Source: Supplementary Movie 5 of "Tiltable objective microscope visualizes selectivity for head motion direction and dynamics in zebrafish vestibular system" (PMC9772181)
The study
The authors built a microscope in which the objective lens and a larval zebrafish tilt together, and use it to image calcium in vestibular hair cells and ganglion neurons during head tilt and vibration.

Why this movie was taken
It records vestibular ganglion neurons (rostral division) in an immobilised 5-day-old Tg(myo6b:jGCaMP7f; myo6b:tdTomato) larva, imaged from the ventral side. jGCaMP7f (green) reports calcium; tdTomato (red) is the reference for cancelling tilt artefacts. Grey level is the change in green-to-red ratio, ΔR/R0, from -100% (black) to 200% (white). Each picture is a maximum intensity projection of six optical slices 5 µm apart, recorded one at a time; single trial. Two clips run in sequence, pitch (nose down/tail down) then roll (lateral down/medial down). The trace above plots tilt angle: 90° one way, hold 5 s, return, then 90° the other way, over about 44 s per clip. Images were acquired at 10 frames/s, counter-rotated, and play at ×4. The dashed line is the ganglion contour. No scale bar.

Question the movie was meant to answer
Does calcium in these neurons change with static head tilt, and if so where, when and for which tilt directions?

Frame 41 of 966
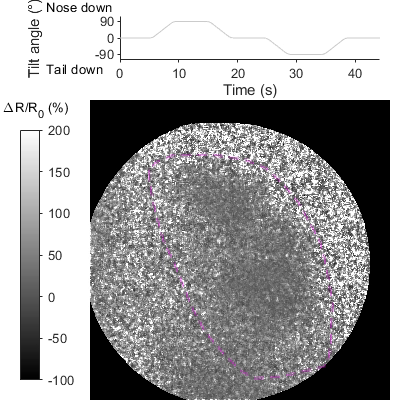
The rostral vestibular ganglion relays head orientation from the inner ear to the hindbrain. Its bipolar neurons send one process to hair cells, notably those of the utricle, and another to central vestibular circuits. From other work, tilt lets gravity shear the otolith across the hair bundles. Bending a bundle toward its tall side opens transduction channels, the hair cell releases more glutamate, and the afferent fires faster, admitting calcium through voltage-gated channels; bending it the other way reduces release. Because bundles point in different directions, individual neurons should prefer different tilts. Larval semicircular canals are thought too small to sense rotation well at this age [PMC10151581], so otolith input probably dominates. Holding the larva nose-down and then tail-down tests which neurons respond, and whether calcium lasts through the hold or marks only the movement.

The neurons are now at their resting reference, with the larva level and the plotted pitch programme not yet begun. Across the ganglion's central cell mass, jGCaMP7f/tdTomato is even, with no distinct cell or cluster raised. This resting level reads about 30% above zero, probably because a maximum projection of noisy slices picks upward fluctuations, so it is the baseline against which responses should be judged. Steady resting firing would be included in R0 and hidden. The bright speckle near and beyond the contour is probably ratio noise where reporter is sparse, not calcium activity.

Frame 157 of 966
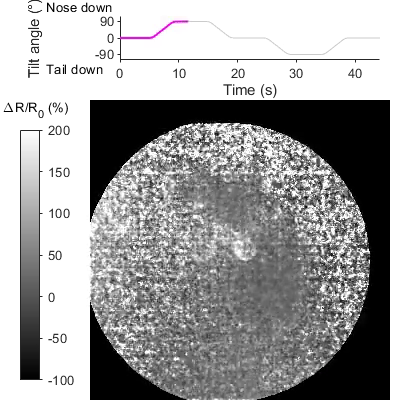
Nose-down tilt has recruited a small group of neurons near the middle of the ganglion, while most of the larger cell masses on either side stays at baseline. A separate, smaller spot on the margin of one mass responds with them. Calcium is flat as rotation begins, clearly raised about halfway through the ramp, and peaks at 8.5-9 s as the head reaches 90°, about 120% above rest in the strongest cell. About 2 s into the hold, all these sites have lost roughly a third of their rise; one rounded, cell-sized spot stands out best, with the patch beside it weaker but still raised.

The tilt probably bends utricular bundles of one orientation toward their tall sides, driving only the afferents they contact. The early peak suggests that these neurons respond partly to the changing angle, with firing adapting once the head is still. The remaining signal could be tonic firing with static tilt, but slow clearance of calcium from the indicator could also outlast the movement; the rest of the hold should help separate these. Fading at constant angle argues against a purely angle-dependent optical artefact. The maximum projection could hide neurons whose calcium fell.

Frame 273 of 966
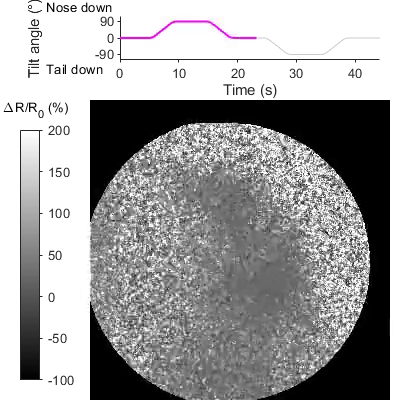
The nose-down neurons stop responding, slowly during the hold and faster as the head rights itself, and no replacement group appears. At the end of the hold the cell-sized spot keeps about half its peak rise, as does the small marginal spot, while the patch beside it keeps little more than a quarter. At mid-return the spot still holds about a fifth, and it reaches baseline near 17.5 s, before the head is level. Now, about 4 s after levelling, the ganglion is at its resting level, as before the tilt.

In other neurons jGCaMP7f usually decays within about a second after brief firing, so the slow decline during the hold probably reflects continued but adapting spiking. In utricular hair cells filmed in the same study, calcium stays nearly flat over an equal hold where the display is not saturated, so adaptation probably arises later, in transmitter release or the afferent itself. Slow clearance of a large calcium load could still contribute, and the faster loss on return fits weakening gravitational drive.

The return ramp is equally fast but opposite in direction, so the lack of a new response argues that movement alone does not excite these cells or their opposites. Tail-down neurons may need tilt beyond level, which the next ramp tests.

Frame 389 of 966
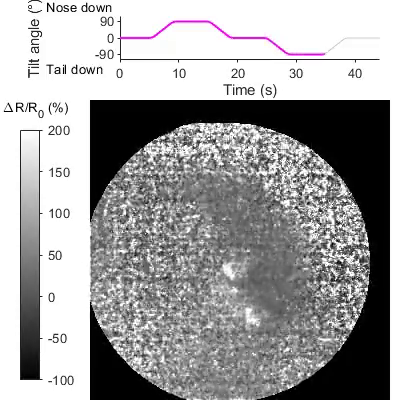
Tail-down tilt recruits a second set of neurons, along one flank of the larger cell mass and next to, but not overlapping, the mid-ganglion nose-down group. Calcium is flat as rotation begins, raised about halfway to 90°, and strongest as the head arrives, in a rounded, roughly cell-sized spot and two patches farther along the flank. It then subsides only partly: near the end of the hold, the spot and the farthest patch keep about three quarters of their peak and the middle patch about 60%, against half or less for the nose-down sites.

These afferents probably contact utricular hair cells whose bundles point the opposite way along the body axis, so each ganglion region would report one direction of pitch. Electron microscopy of another larva likewise predicts separate rostral-tilt and caudal-tilt afferents along the ganglion's rostrocaudal axis [PMC9420129]. A signal lasting over 5 s at constant angle outlives the indicator's usual decay, favouring continued firing with static tilt on top of an adapting response to movement. The return from nose-down, rotating in this same direction, left them quiet, so tilt beyond level matters. Reporter is sparser at this edge, but coherent clusters fading at fixed angle are hard to explain as noise or optical artefact.

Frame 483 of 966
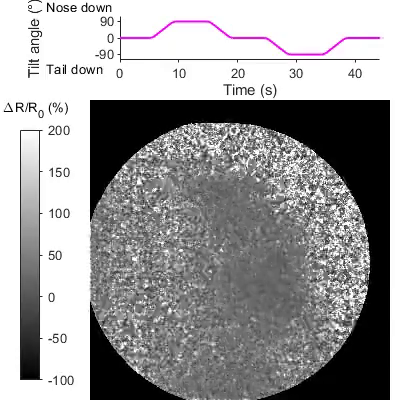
The tail-down neurons fall silent as the head rights itself. The flank sites, which had outlasted the hold, are down to about a fifth to two fifths of their peak at halfway back, are lost shortly before the head is level (37-38 s), and stay at resting level for the remaining 5-6 s. This loss over roughly 3 s, after a slower fade at fixed angle, suggests that utricular drive fell as gravity stopped shearing the bundles, so release onto these afferents dropped. Indicator decay probably stretches the tail of the signal, so the patches' presence at mid-return does not by itself prove firing there.

The time course of this loss is close to that of the nose-down spot on its own return. The difference lies in the hold, through which the tail-down sites kept more of their peak, hinting at a more sustained response, though a single trial cannot establish that. The mid-ganglion nose-down neurons show no response although the head rotates in their preferred direction. Both pitch groups therefore need tilt beyond level, not rotation direction alone. No rebound appears, although the maximum projection could hide a small undershoot.

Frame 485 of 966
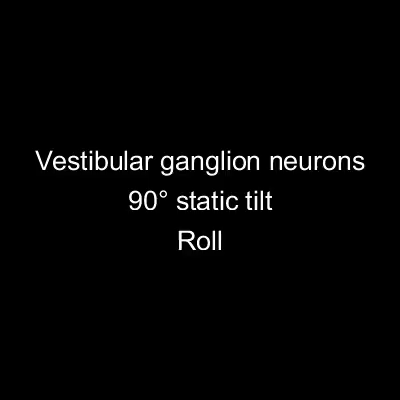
No ganglion activity can be read here, because a title card separates the pitch clip from the roll clip. The last pitch picture still shows the cell mass at its resting level, about 5-6 s after levelling, so neither pitch group left a lasting calcium rise in this trial.

Roll asks a different question of the same relay. It should turn the shear on the utricular otolith from the nose-tail axis to the mediolateral axis, favouring hair cells whose bundles point sideways. From other work, utricular bundles fan out over many directions, with an opposed population across a polarity-reversal line that lies near the lateral edge [PMC9420129]. Lateral-down and medial-down roll could therefore recruit different afferents, perhaps in unequal numbers. Obliquely oriented bundles could also drive some of the same neurons in pitch and roll, so overlap with the mid-ganglion and flank groups would suggest mixed tuning, whereas new locations would suggest a finer map of direction.

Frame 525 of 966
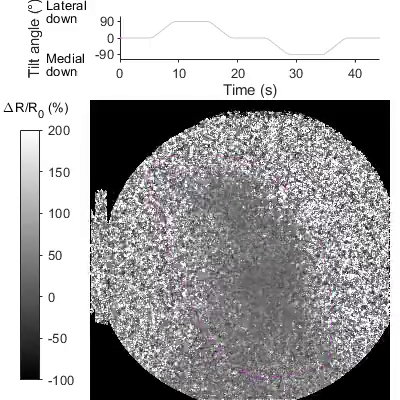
The ganglion neurons are back at a resting reference, with the larva level at the start of the roll programme. jGCaMP7f/tdTomato is even throughout the central cell mass, at about the same offset above zero as before pitch, and neither the mid-ganglion nose-down group nor the flank tail-down group stands out. With the head level, gravity probably presses the otolith roughly along the bundles of the near-horizontal utricle and shears them little, so hair cells would release glutamate only at their resting rate. Any steady afferent firing is hidden in R0, and if R0 was reset for this clip, the flat map cannot show whether resting calcium matches that before pitch.

Lateral-down roll comes first and lowers the imaged ear. In other vertebrates, most utricular afferents are excited by ear-down tilt, so this direction might recruit more neurons than medial-down. No roll response has yet been seen here.

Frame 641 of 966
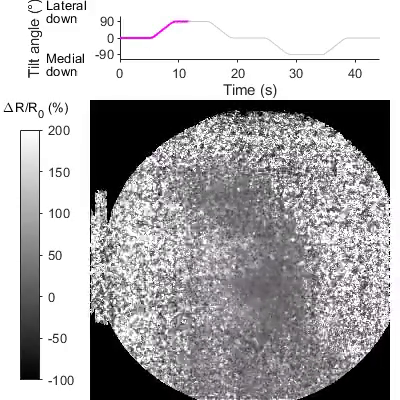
Lateral-down roll recruits neurons from the middle of the ganglion down the flank of the larger cell mass, spanning sites that had answered opposite directions of pitch. The strongest rise, about 80% above rest, lies within the nose-down region; the rounded tail-down spot also responds, and the patches farther along the flank do so more weakly. Most of both larger cell masses stays at rest. Calcium is flat as rotation begins, raised about halfway through the ramp and strongest at about 9 s, as the head reaches 90°. About 2 s into the hold, a third to a half of the rise has gone, leaving a diffuse elevation.

Ear-down tilt probably bends sideways-pointing utricular bundles toward their tall sides, giving these afferents a burst of glutamate. Fading at constant angle suggests adapting firing, with the change in tilt reported more strongly than the static angle.

The overlap suggests that some afferents prefer oblique directions, ear-down with nose-down or ear-down with tail-down, although neighbouring cells, or cells at different depths merged by the projection, could also explain it. In utricular hair cells filmed in the same study, lateral-down likewise excites a broad band reaching toward both pitch zones. Part of the elevation may be optical, because the sparse-reporter edge beside these cells also brightens.

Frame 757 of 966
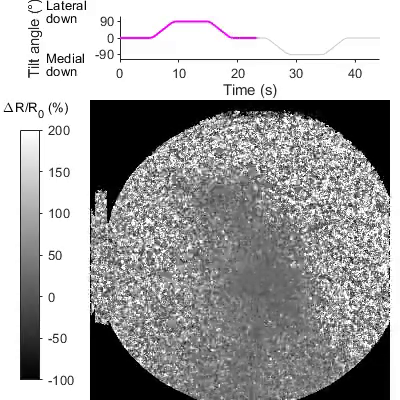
The lateral-down neurons finish adapting while the ear is still down, and righting the head recruits no visible replacement group. The elevation from mid-ganglion to the flank falls to about a third to a half of its peak by the end of the hold, is faint as the return begins and is lost by about mid-return; the ganglion then stays at resting level for about 4 s after levelling. No distinct cell-sized spot persists, unlike in either pitch direction, so this plane shows little evidence of sustained firing to ear-down tilt. Utricular hair cells filmed in the same study hold their calcium nearly flat through an equal lateral-down hold, so the fading probably arises in transmitter release or the afferents.

Much of that late elevation may not be calcium: the sparse-reporter edge beside it stays bright throughout the hold and darkens only as the head levels, following angle as an incompletely cancelled optical offset would, and discounting the ganglion's immediate surroundings leaves only a small rise. The earlier peak, which faded at fixed angle, is harder to explain this way. The quiet return again shows that rotation alone is not enough; medial-down neurons, if present, may need tilt beyond level.

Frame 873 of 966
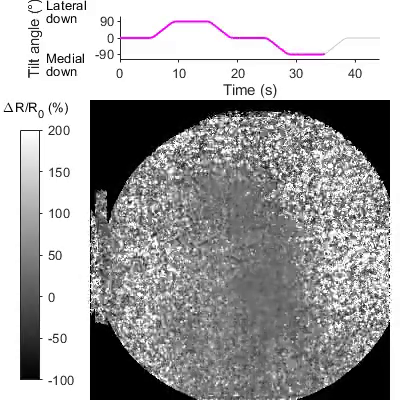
Medial-down roll recruits no clear group of ganglion neurons. jGCaMP7f/tdTomato stays at its resting level across the cell masses and the mid-ganglion through the ramp to 90° and almost the whole hold; scattered bright points around mid-ramp are isolated, do not persist and are no larger than the flicker. The nose-down, tail-down and lateral-down sites all stay quiet, within about 5% of rest on average for most, although the ramp is as large and fast as those that excited them.

The opposed hair cells are not simply unresponsive: in utricular hair cells filmed in the same study, medial-down excites a narrow strip along one margin. This roll asymmetry therefore fits a utricle dominated by hair cells tuned to ear-down tilt, with fewer afferents carrying the opposite signal. In another larva these afferents were intermingled with the rest of the ganglion [PMC9420129], so they would not form an obvious cluster. They could also lie outside these six slices or respond too weakly for one trial. Ear-up tilt probably closes channels in the lateral-down hair cells and cuts their glutamate release, but no clear dip in afferent calcium is visible, perhaps because resting calcium is already low or the maximum projection hides it.

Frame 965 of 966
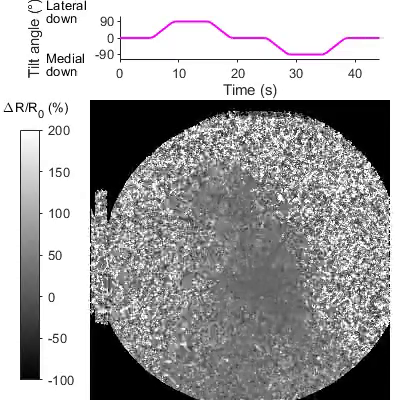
The ganglion neurons stay quiet as the head rolls back from medial-down to level and for about 5 s afterwards, with jGCaMP7f/tdTomato at its resting level across the cell masses and mid-ganglion. This return turns the head in the direction that excited the lateral-down neurons, yet they do not respond, so they too seem to need tilt beyond level. If ear-up tilt had suppressed their transmitter release, its recovery produces no visible rebound. Beyond the cell mass, the sparse-reporter edge dims as the head levels, which again fits an angle-dependent optical offset rather than firing.

In this trial, calcium therefore does change with head tilt, but in selected neurons: nose-down recruits the mid-ganglion, tail-down recruits the neighbouring flank, lateral-down recruits sites overlapping or bordering both, and medial-down recruits no clear group. Responses peak around the arrival at 90° and then adapt; only the pitch groups keep distinct cell-sized signals late into the hold, most strongly for tail-down. Utricular hair-bundle orientation probably underlies this map, but repeated trials would be needed to establish each cell's tuning.

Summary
Rostral vestibular ganglion neurons carry head-orientation signals from inner-ear hair cells to the hindbrain. Tilt probably makes gravity shear the utricular otolith, so differently oriented bundles drive different afferents. At rest, jGCaMP7f/tdTomato was even (about 30% above zero, probably from projecting noisy slices), with any steady firing hidden in R0. In pitch, nose-down rotation (about 5.5-9 s) recruited a mid-ganglion group and a small marginal spot that peaked near 90° and faded; one cell-sized spot kept about half its peak late in the hold and was lost near 17.5 s, during the return. Tail-down (about 25-29 s) recruited a neighbouring flank group, whose sites kept about 60-75% of their peak until the hold ended and were lost by about 38 s. In roll, lateral-down (about 5.5-9 s of that clip) recruited sites from mid-ganglion down the flank, overlapping or bordering both pitch groups, which lost a third to a half of their rise within about 2 s; medial-down (about 25-35 s) recruited no clear group. Returns to level recruited no new group. The ganglion thus gave direction-selective, adapting responses, with stronger sustained components in pitch, especially tail-down.

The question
Partly. Calcium changes with head tilt in selected neurons: mid-ganglion for nose-down (frame 157), the flank for tail-down (frame 389) and both regions, less strongly, for lateral-down (peak near frame 617, fading by frame 641), with no clear medial-down group (frame 873). Responses begin during the ramp, peak around the arrival at 90° and adapt. Frame 389, over 5 s into the hold, is the best evidence for a truly static response; the nose-down spot is weaker evidence, and lateral-down is mostly transient once an angle-following offset is discounted. Frames 273, 483, 757 and 965 show recovery to baseline. Direction and location are fairly clear for pitch. With one trial, slices recorded separately, sparse-reporter noise and a maximum projection, weak, inhibited or medial-down cells could be missed.

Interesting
1. Rotating back to level never excited the group preferring that rotation direction. Tilt beyond level may gate these afferents, with adaptation adding the early peak. Hair cells filmed in the same study hold their calcium nearly flat through the same holds, so the adaptation probably lies in transmitter release or the afferent. Fairly sure of the first within this trial, less sure of the second. Test: vary tilt speed, start angle and hold length, record spikes, and image release and afferent calcium together.

2. Nose-down and tail-down neurons occupy separate, neighbouring sites, while lateral-down overlaps or borders both. This fits the map of bundle direction predicted by electron microscopy [PMC9420129], with some afferents tuned obliquely. Moderately sure of the pitch separation, unsure whether single cells are shared. Test: apply oblique tilts with single-slice, cell-resolved imaging, then trace each afferent to its hair cells' bundle orientations.

3. Lateral-down gave a mostly transient response and medial-down none, although hair cells in the same study do respond to medial-down along one margin. Medial-down afferents may be few and scattered. Low confidence, since a weak response or cells outside the slices could explain it, and an apparent angle-following offset affects the edge during roll and pitch. Test: image both ears, more depths and older larvae over repeated trials, with a calcium-insensitive reporter as control and otolith-deficient larvae to confirm utricular origin.

